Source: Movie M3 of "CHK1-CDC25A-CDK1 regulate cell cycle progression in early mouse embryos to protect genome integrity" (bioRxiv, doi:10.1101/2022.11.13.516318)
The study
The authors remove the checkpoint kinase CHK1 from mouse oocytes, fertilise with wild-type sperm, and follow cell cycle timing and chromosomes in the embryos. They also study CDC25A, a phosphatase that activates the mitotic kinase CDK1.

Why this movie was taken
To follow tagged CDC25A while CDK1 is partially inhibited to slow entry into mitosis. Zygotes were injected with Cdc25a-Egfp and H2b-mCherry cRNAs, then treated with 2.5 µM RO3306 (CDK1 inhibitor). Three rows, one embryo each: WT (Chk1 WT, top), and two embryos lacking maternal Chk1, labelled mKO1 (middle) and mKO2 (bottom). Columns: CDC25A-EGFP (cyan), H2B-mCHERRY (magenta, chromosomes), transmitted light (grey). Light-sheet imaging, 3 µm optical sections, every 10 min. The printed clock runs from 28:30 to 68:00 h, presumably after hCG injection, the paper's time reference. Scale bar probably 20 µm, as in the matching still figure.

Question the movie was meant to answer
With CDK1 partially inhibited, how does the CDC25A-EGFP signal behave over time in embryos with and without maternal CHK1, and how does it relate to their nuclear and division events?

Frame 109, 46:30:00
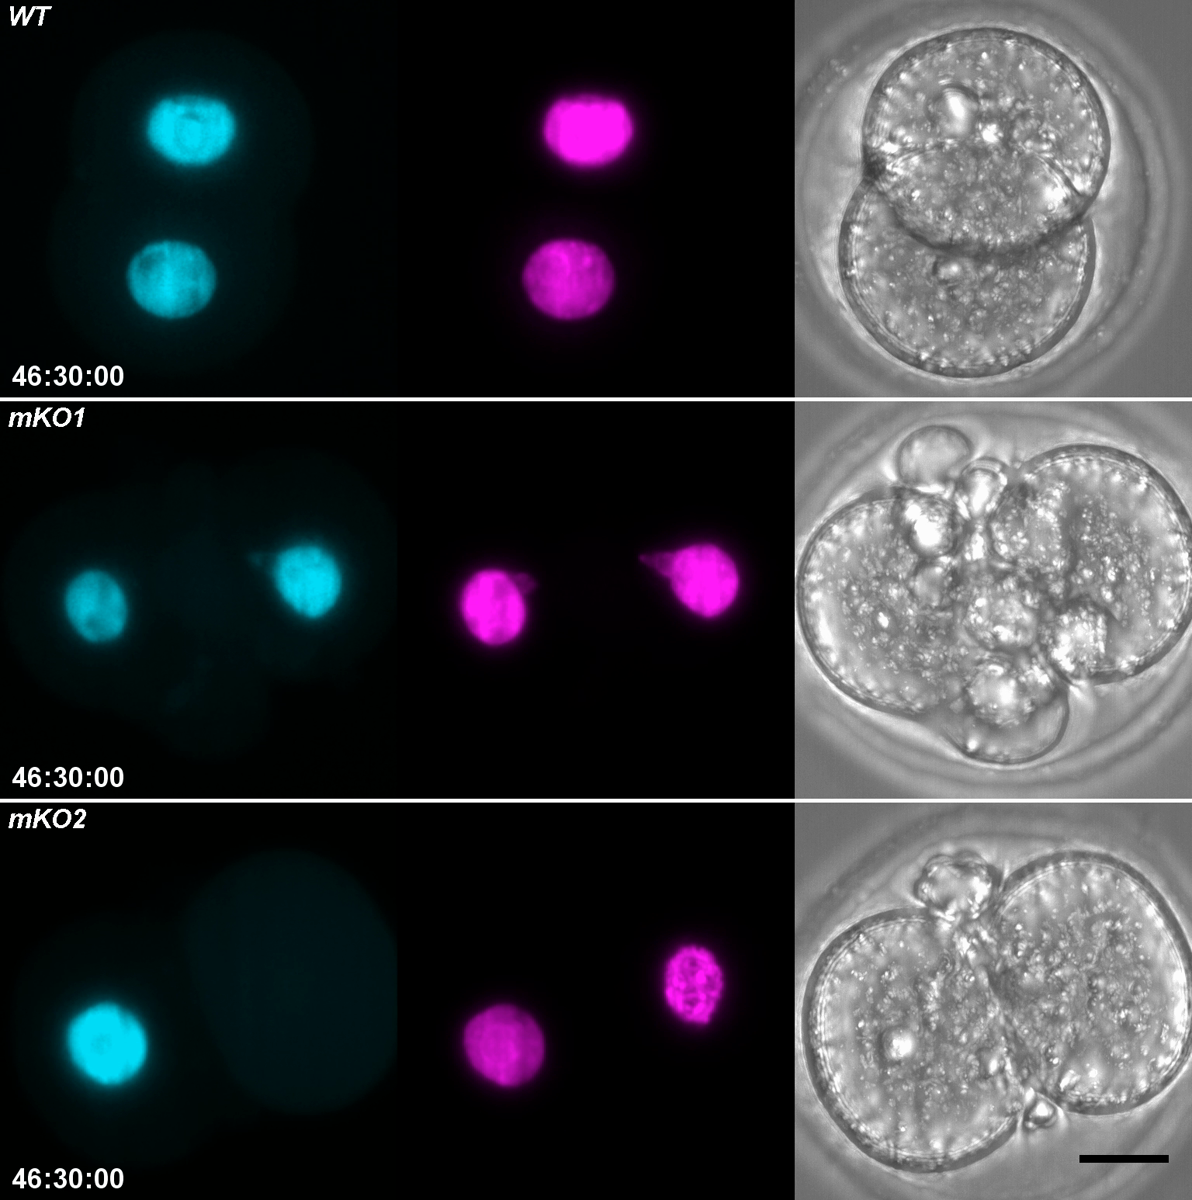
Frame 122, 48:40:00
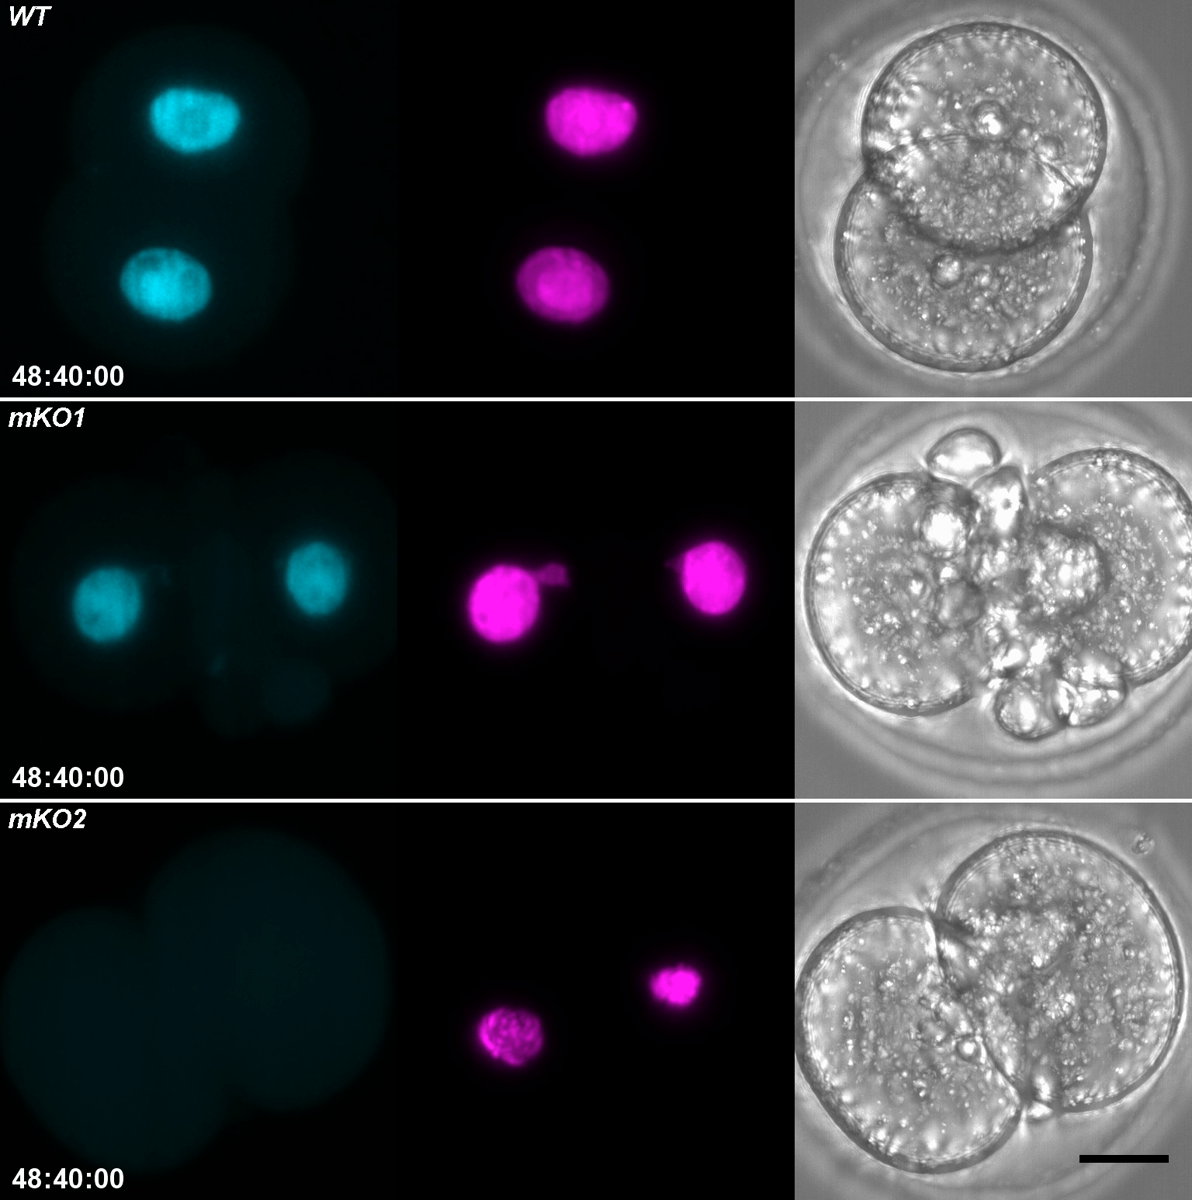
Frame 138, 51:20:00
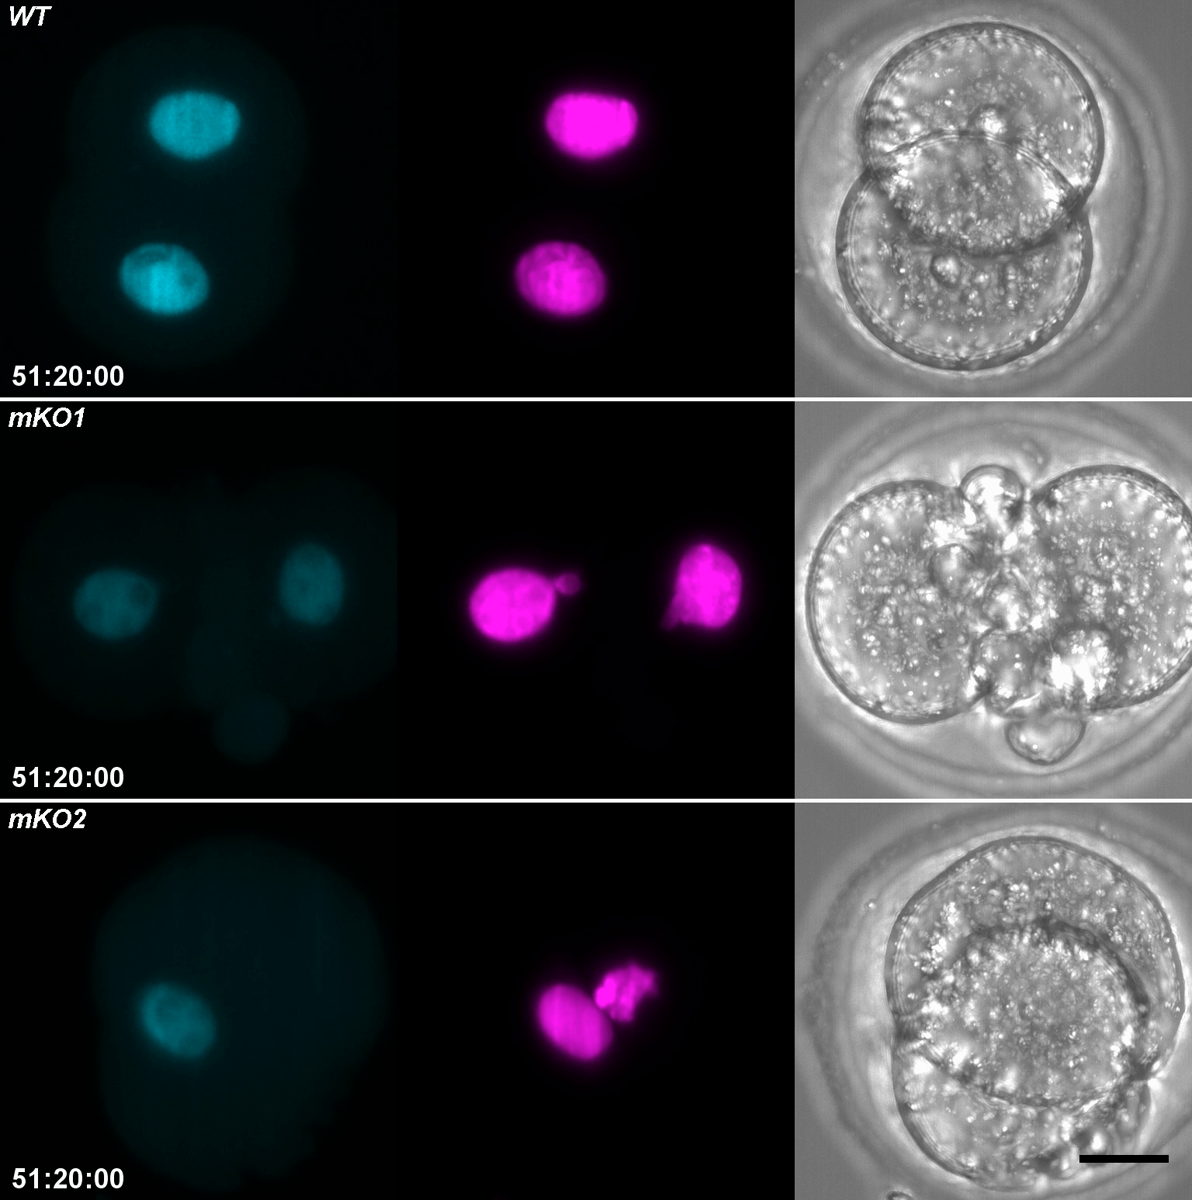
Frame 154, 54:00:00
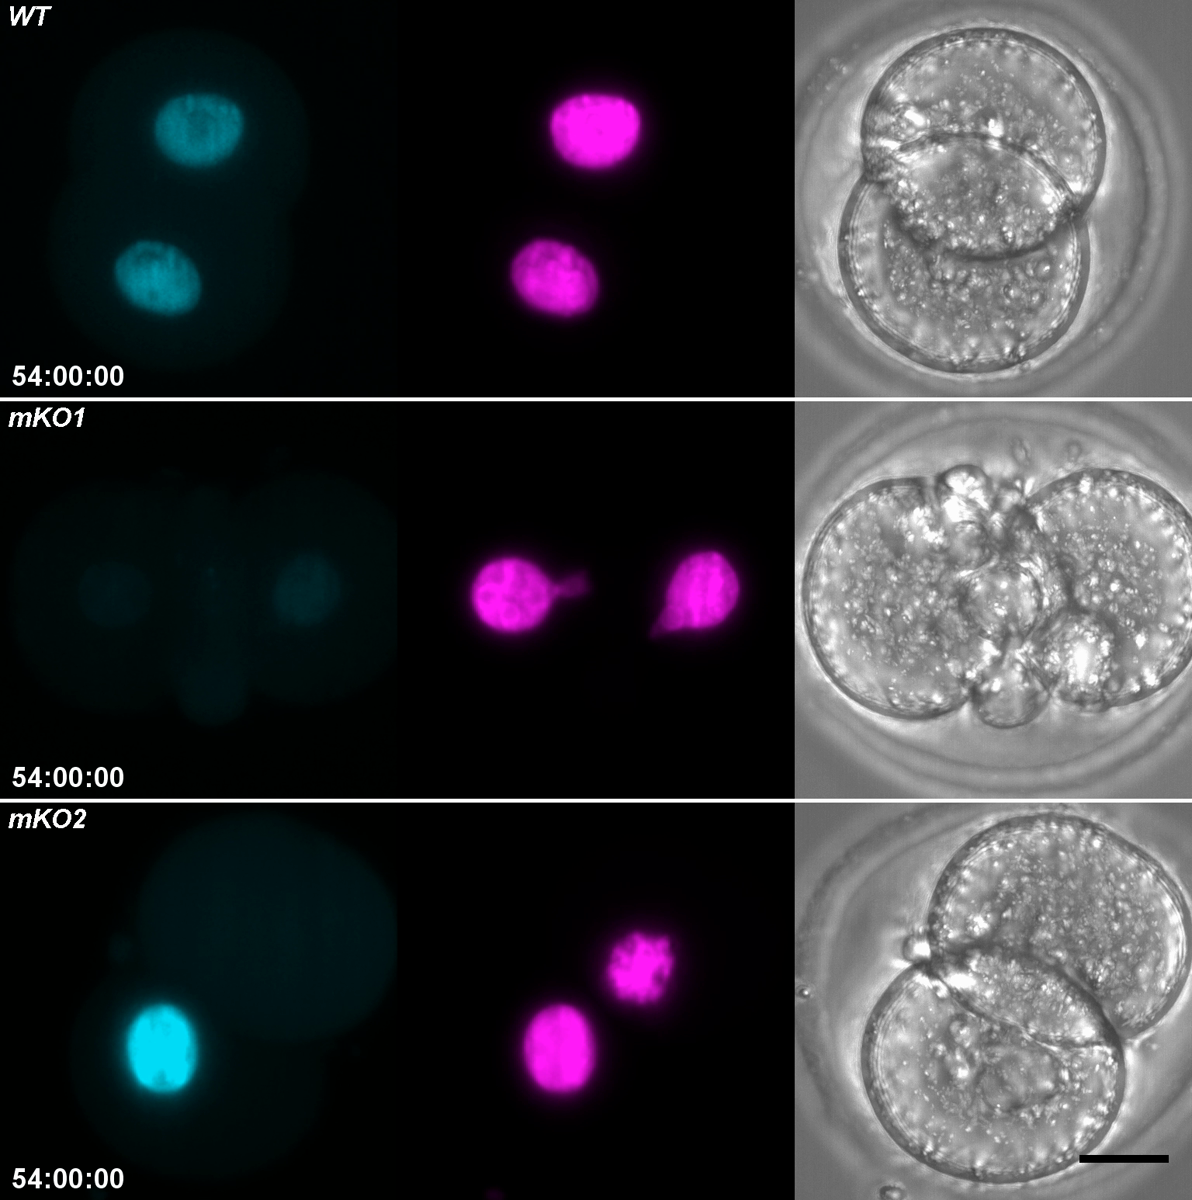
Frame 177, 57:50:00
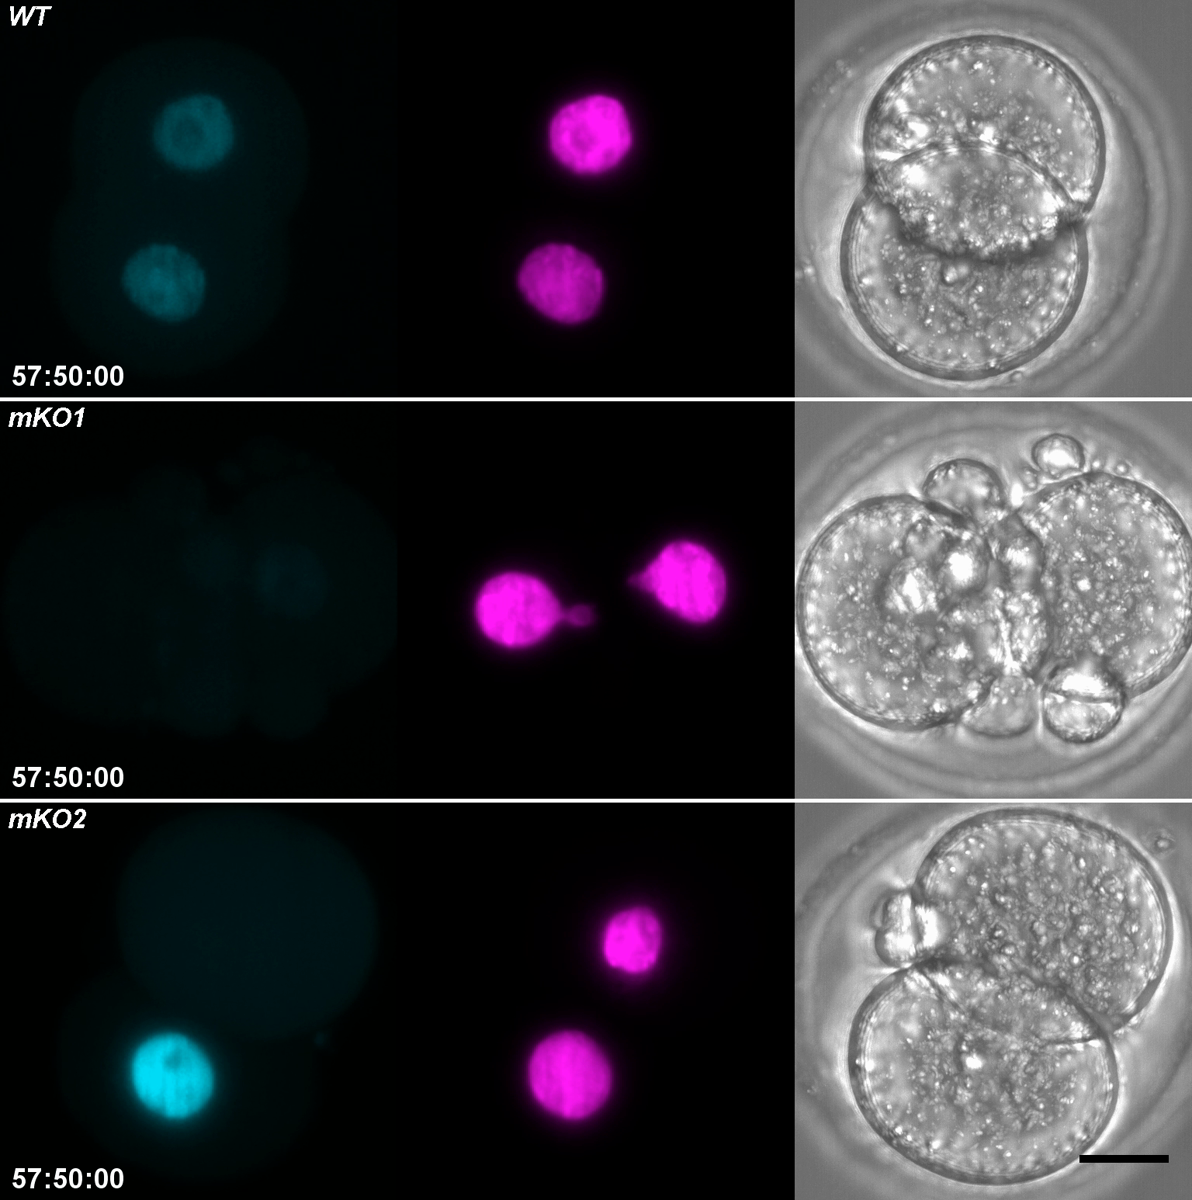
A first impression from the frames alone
After more than 11 h in mitosis, a blastomere rebuilds a rounded interphase-like nucleus that hardly takes up CDC25A. Seen: the sister that leaves mitosis after about 2.5 h refills its single nucleus with CDC25A to the display ceiling within about an hour (51:00-52:10), and its cytoplasm darkens. The long-held sister decondenses from about 58:00-61:20 and becomes smooth and round, but by 65:20-68:00 its nucleus is only about a fifth above a cytoplasm that stays CDC25A-rich. Protein is therefore available but not concentrated. Chromatin decondensation and CDC25A import are separated in one embryo with a built-in control. Inference: possible causes are a leaky envelope, few nuclear pores, or CDC25A kept cytoplasmic by persistent mitotic phosphorylation or 14-3-3 binding.

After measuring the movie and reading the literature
After long mitosis, new nucleus barely collects CDC25A
In one cell of one two-cell mouse embryo, after roughly 11 hours in mitosis, a round nucleus slowly re-formed but green-tagged CDC25A signal stayed mostly spread through the cytoplasm, while its sister cell, after a short mitosis without division, refilled its nucleus within about an hour; why is untested.

What cannot be tested comes first. There is no envelope marker, no import reporter, no CDK1 readout and no proof that the late green signal is intact CDC25A. There is also only one long-held cell, so neither mechanism nor a role of mitotic duration is shown.

What is seen is clear. In one embryo lacking maternal CHK1, with extra CDC25A-EGFP and partial CDK1 inhibition, the blastomere that entered mitosis first emptied its nuclear signal by 46:20 while its cytoplasm rose from 10 to 17.5 units. Its chromatin stayed clumped until about 57 h, then rounded and regrew to pre-mitotic size, with a nucleolus-like hole by 64-65 h. At 68 h its cytoplasm was still 17.0 and its nucleus 22.7. The raw ratio rose from 1.07 to 1.33.

The sister dispersed by about 48:20, formed a nucleus at about 51 h without visible anaphase, and passed 170 units within an hour, while its cytoplasm drained to 12 and later 9.5. In all, 9 of 9 nuclei after short mitoses filled strongly and 1 of 1 after a long mitosis did not; only the sister is matched for cycle and age.

Ordinary artefacts fail. The cells do not swap, histone is bright in the dim nucleus, and the cytoplasm steps up and down with each emptying and filling. Late mKO1 nuclei are as dim, but they filled first and their cytoplasm is at baseline.

Several measurements limit the claim. Mitotic chromatin already gives 1.07-1.14, so the gain is small but real; it was still present and had been rising late, so uptake is slow, not absent. The nucleus regrew fully, which suggests some import. Free EGFP in the authors' movie gives 0.99-1.12, against 1.22-1.29 for the held nucleus by a near ring. That is somewhat above passive mixing, but cleaved EGFP is not excluded.

The best reading is incomplete or faulty mitotic exit after a long arrest, at about 60%, without choosing between a poor envelope and retention of CDC25A.

The paper reports the dispersal (Figs 3G, S4I-J) but ends its curves at envelope breakdown, and its last still precedes decondensation. The nearest paper opened shows CDC25A abundant in mitosis and destroyed on exit; exit requires CDK1 loss, and pore-poor envelopes on lagging chromatin are known. What remains new is one cell with persistent cytoplasmic signal beside a re-formed nucleus. It is worth one test with an NLS reporter.

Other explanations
1. CDC25A-specific cytoplasmic retention, general import normal (about 25%, inside the main class). For: nucleus regrows. Against: no import reporter; untested.
2. General envelope, pore or import defect, including slow recovery (about 35%, inside the main class). For: near-equal concentrations, gradual rise. Against: regrowth to full size.
3. Signal is EGFP cleaved from CDC25A or non-importable fusion (about 25%). For: long stability, near-uniform spread. Against, weakly: free EGFP in M4 gives near-ring ratios of about 0.99-1.12, against 1.22-1.29 here by a near ring. The two measurements used similar but not identical rings, and M4's display baseline is clipped, so this does not exclude cleaved EGFP.
4. Imported normally then degraded in the nucleus (about 5%). For: WT and mKO1 nuclei lose signal. Against: the cytoplasm would drain as in the sister, unless new synthesis balances it, which was not measured.
5. Autofluorescence (about 3%). Against: cytoplasm steps up at both dispersals and down at the sister's refilling.
6. Depth, display or identity swap (about 2%). Against: bright H2B, visible hole, tracking.
7. Dying cell with passive chromatin swelling (about 5%). Against: outline intact to 68:00, but no viability marker.
The reader's refutation test: late mKO1 nuclei are as weak (16.7/10.8 and 10.2/9.4), but both first filled to about 165-185 and their cytoplasm is then at baseline, so they reflect loss of protein, not weak uptake.

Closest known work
Nearest opened: PMC9986519 (selected passages): in HeLa, CDC25A is phosphorylated and abundant in mitosis and undetectable in G1 after APC/C-CDH1 destruction. Same: stable mitotic pool. Left as new: one embryo cell in which the tagged signal persists in the cytoplasm after chromatin decondensation and hardly re-enters the nucleus.
PMC6706241 (opened, passages): residual Cdk1 blocks decondensation and envelope reformation, Cdk1 inactivation triggers both. Differs: here decondensation occurs with poor CDC25A uptake.
PMC5814256 (opened, passages): lagging chromatin assembles lamin A but not pores or importin beta. Differs: lagging fragments in fixed cells, not a whole nucleus.
PMC13672370 (not opened, abstract opening only): mitotic slippage gives deformed, soft nuclei; import of CDC25A not mentioned in the part seen.
PMC13561880, PMC12440036 (not opened): Nup62 loss arrests pore assembly. PMC8324300 (not opened): CDK1 controls CHMP7-dependent envelope sealing. PMC7574881 (not opened): CHK1 in first cleavage.
Ten searches found no report of CDC25A uptake after prolonged mitosis in embryos; the peer-reviewed version of the source was not returned.

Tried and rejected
Identity swap on rotation: rejected. Depth dimming: rejected (bright H2B, EGFP hole). mCherry bleed-through: under 1 unit in a depleted mKO1 nucleus. Autofluorescence: rejected by matched cytoplasmic steps. Near-nucleus ring: replaced by far cytoplasm because of glare in bright nuclei; both reported for the held cell. Free-EGFP benchmark: corrected here to 0.99-1.12; it does not settle cleaved EGFP. M4 CDC25A cytoplasm is clipped to zero, so no ratio. Second long-held CDC25A-EGFP cell: none found in the movies viewed. Exit time is judged from chromatin shape (46:10 to about 57:30) and could be off by 1-3 h. Not done: M6 viewing, raw data, a bleaching correction.

